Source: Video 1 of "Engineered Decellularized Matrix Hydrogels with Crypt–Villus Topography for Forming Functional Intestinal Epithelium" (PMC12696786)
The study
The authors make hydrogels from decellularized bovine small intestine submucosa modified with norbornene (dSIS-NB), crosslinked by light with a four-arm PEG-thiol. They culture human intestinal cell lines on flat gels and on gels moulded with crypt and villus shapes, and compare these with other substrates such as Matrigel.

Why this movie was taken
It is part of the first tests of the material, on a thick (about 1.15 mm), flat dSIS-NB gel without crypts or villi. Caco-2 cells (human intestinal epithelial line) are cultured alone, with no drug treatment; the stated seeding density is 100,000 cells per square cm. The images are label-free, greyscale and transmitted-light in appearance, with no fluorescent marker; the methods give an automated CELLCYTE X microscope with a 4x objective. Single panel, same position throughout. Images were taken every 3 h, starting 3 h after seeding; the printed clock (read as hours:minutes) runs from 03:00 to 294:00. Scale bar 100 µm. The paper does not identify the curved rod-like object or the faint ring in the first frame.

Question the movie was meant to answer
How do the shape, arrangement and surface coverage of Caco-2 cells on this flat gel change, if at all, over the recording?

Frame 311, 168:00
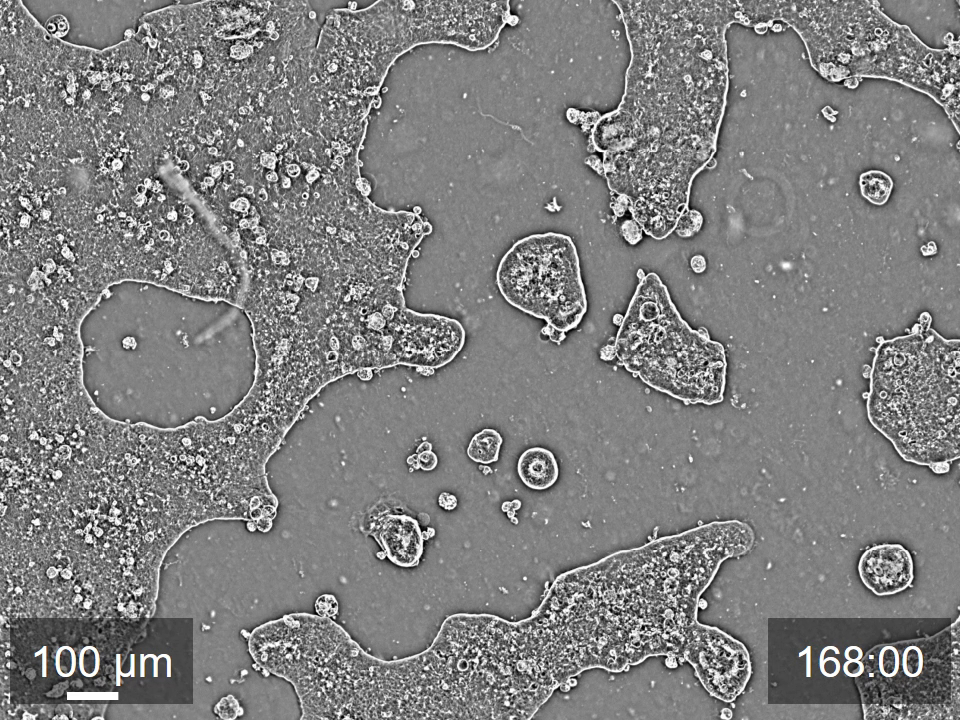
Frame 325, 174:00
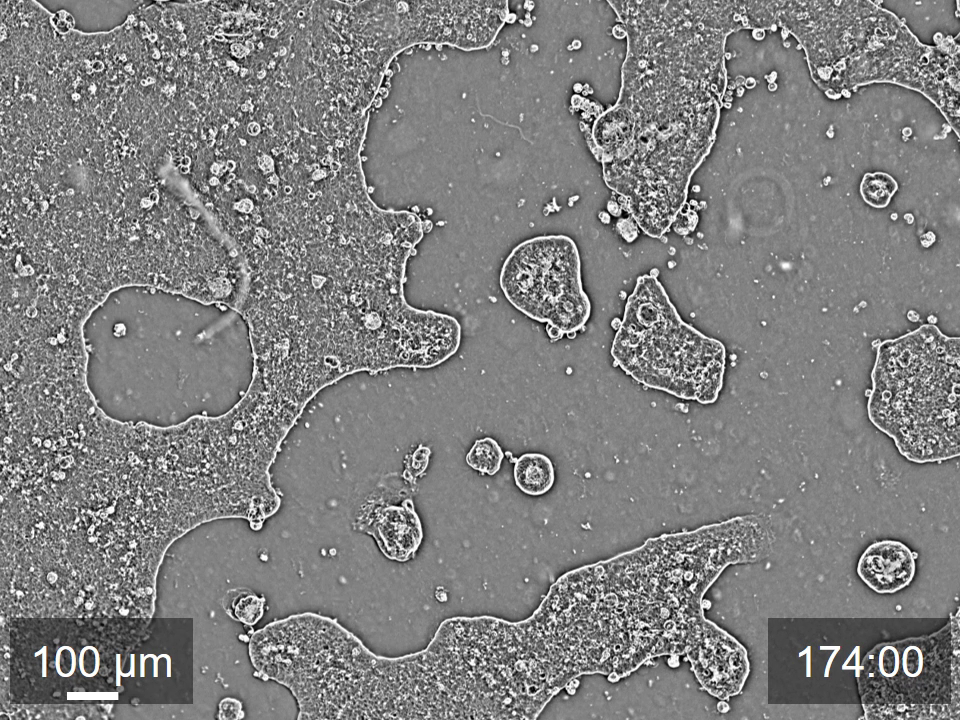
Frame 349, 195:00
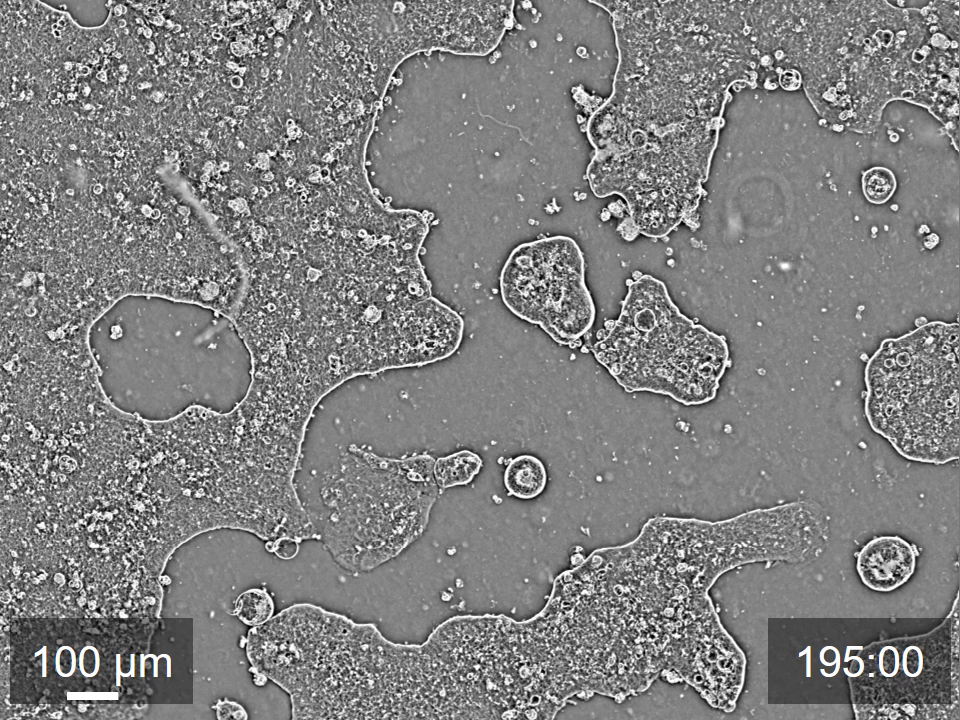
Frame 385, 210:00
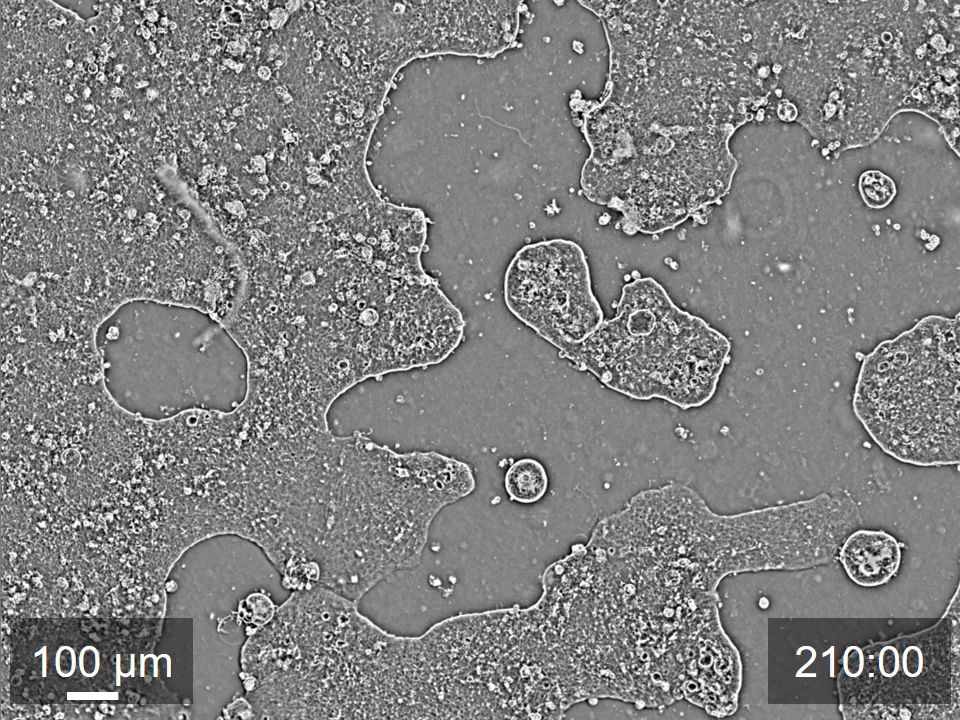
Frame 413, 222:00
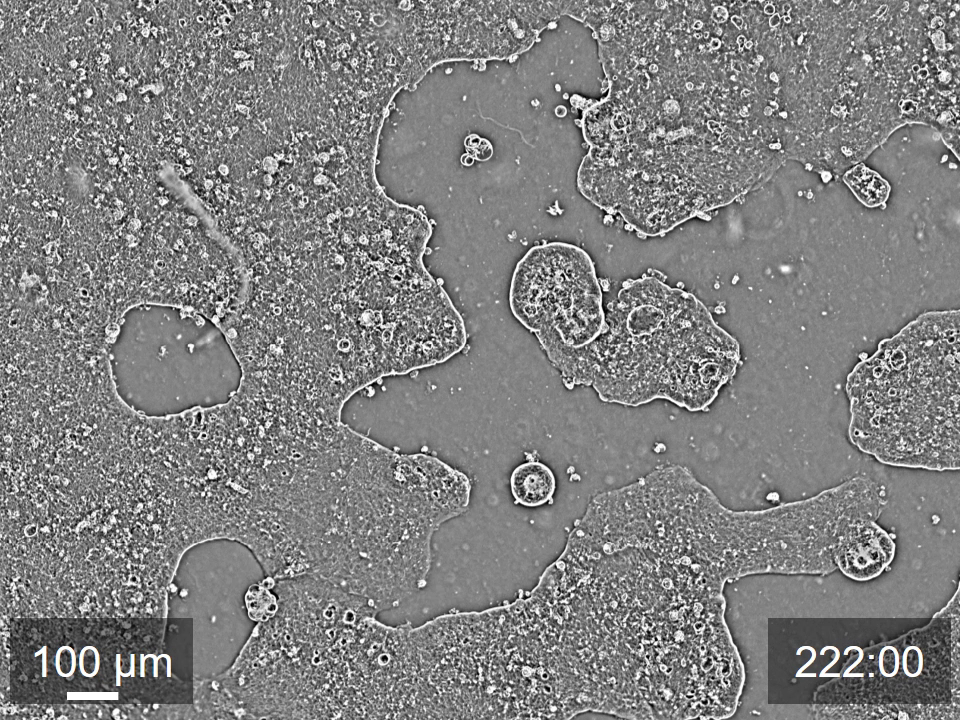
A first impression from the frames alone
Unconnected bodies change to thin diffuse fronts within a similar time window. The isolated cluster's fringe (about 162-165 h) and the lowest island's diffuse right-arm front (by 171 h) appear within about 10 h although the bodies are not connected in the field. A similar front is seen near the upper island's right-hand neighbour by 195 h, with its onset partly hidden by the 183-192 h imaging gap. Other rims, such as the main sheet's right tip, remain sharp. This could mean a field-wide permissive cue, such as conditioned medium, secreted matrix or progressive gel softening, plus local thresholds. With three sites, chance is not excluded.

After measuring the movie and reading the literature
Cell islands resume spreading, but not in synchrony
In one filmed field of human gut cells on a soft gut-matrix gel, spreading slowed while island edges were sharp, then ten sites began to spread again over about 80 hours, with no more tight grouping in time than chance would give; the cause is untested.

The test this claim most needs, replicate fields, cannot be run: the paper supplies one movie of Caco-2 on a flat dSIS-NB gel. The test that could be run, grouping of onsets within this field, came out against a synchronous switch.

The edge changes themselves are real. The isolated cluster has a closed bright rim at 159 h, a second contour at 162 h and a skirt at 165 h, and becomes a flat sheet by 195 h. The lowest island's right arm thins at 165 h, is diffuse at 171 h and then extends. The third named site only thins from about 171 h and is diffuse by 195 h, across an imaging gap.

A census of ten sites gives onsets from about 159 to 237 h. Over 147-240 h, three or more onsets within 9 h are expected by chance 95% of the time, and the largest group, four, has P of about 0.43. Scoring was by eye and unblinded, and the rim metric clearly backs only about five of the ten.

Some results go the other way. None of the ten onsets precedes 156 h, and over 105-240 h the uniform model fits poorly (KS p=0.06). Coverage growth falls from 0.32 to 0.09% per hour at 105-138 h and recovers to 0.33 from 147 h, and weak rims become rare at 105-159 h after being common before 60 h. A slow shared change with local thresholds therefore remains possible; a tight common window is what fails. Part of the change at 105 h may be imaging or medium exchange.

No cause was tested. Contact accompanies the change at the top bay and central pair, but the cluster and low tip start without visible contact. Softening is disfavoured: the 2 kPa gel is reported stable for over three weeks, and marks in the gel keep their spacing to 195 h, with a 3-pixel discrepancy at 210 h. At least three onsets precede the probable medium change at 174 h, but one near 222 h could contribute to later ones.

On Matrigel, colonies sampled stay mostly compact; the crypt-villus movie fills too early. Figure 1e shows a slow step at days 5-6 that the passages read do not discuss; the images of Figs S2-S3 could not be displayed. Delayed cluster-to-sheet wetting is known in breast spheroids. What is left is a one-field description of slowing and staggered restart, checkable in the authors' twelve positions.

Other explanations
1. Slow shared permissive change (own matrix, conditioned medium, crowding by proliferation) with local thresholds: about 0.3 as main cause. For: coverage slows to 0.09 %/h then recovers to 0.33; 0 of 10 onsets before 156 h. Against: no tight window; rims of one island differ. No conditioned-medium, matrix or proliferation test can be run on these movies.
2. Gel softening: about 0.05. Against: if this gel is the 1.2 wt% PEG4SH (about 2 kPa) formulation of the Methods, it is reported stable over 3 weeks, whereas about 1 kPa gel degraded after 10 days. Rod, ring, spot and thread hold relative position within about 2 px to 195 h; rod and ring differ by about 3 px at 210 h, with a poor rod match (0.35-0.4) once cells cover it. Modulus is not measured, so this is weak evidence.
3. Medium renewal: about 0.05 for the first group. Pattern-correlation dips at 105, 174 and 222 h (0.49, 0.54, 0.42) fit the stated 2-3 day refresh but no log exists. At least 3 of 10 onsets (top bay, cluster, low tip) precede the 174 h dip. Against my rejection: the triplet changes at 174-177 h and about 3 onsets lie near 222 h, so a part in later onsets is open.
4. Focus or optics: below 0.05 for the fronts. Sharp and diffuse rims share frames and the fronts then advance; spot match 0.99-1.00. It may contribute to the field-wide change at 105 h.
5. Imaging gap 183-192 h: real, blurs the third site only.

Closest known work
Nearest opened: PMC12442610. Breast carcinoma spheroids on matrix-coated substrates pass from rounded to flat monolayer by active wetting; controls wet partially and reach linear spreading later; delayed wetting on laminin is suggested to reflect gradual matrix deposition. Same: compact cluster to advancing sheet, with delay. Differs: breast cells, coated glass, hours not days, no co-existing sheets, no onset-synchrony test. Left as new: only a description, from one field, of Caco-2 islands slowing for about 1.5-2 days and restarting over about 80 h. Abstracts or openings only: PMC8786814 (model of cohesive clusters with traction against contractility), PMC11908352 (IRSp53 and active wetting), PMC4831833 (edge speed depends on initial geometry). Six title/abstract searches found no Caco-2 equivalent; this is not a thorough search.

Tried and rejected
Halo-brightness rim classification did not separate sharp from diffuse; replaced by a ridge filter, noisy at small sites. A first ridge script crashed though its arrival map printed. Gel deformation by fiducials: no strain to 195 h, about 3 px discrepancy at 210 h. Medium exchange by pattern correlation: does not precede the first onsets, open for later ones. Focus rejected for the fronts. Supplement image view failed. Not runnable: replicate fields, blinded scoring, modulus, matrix, traction.

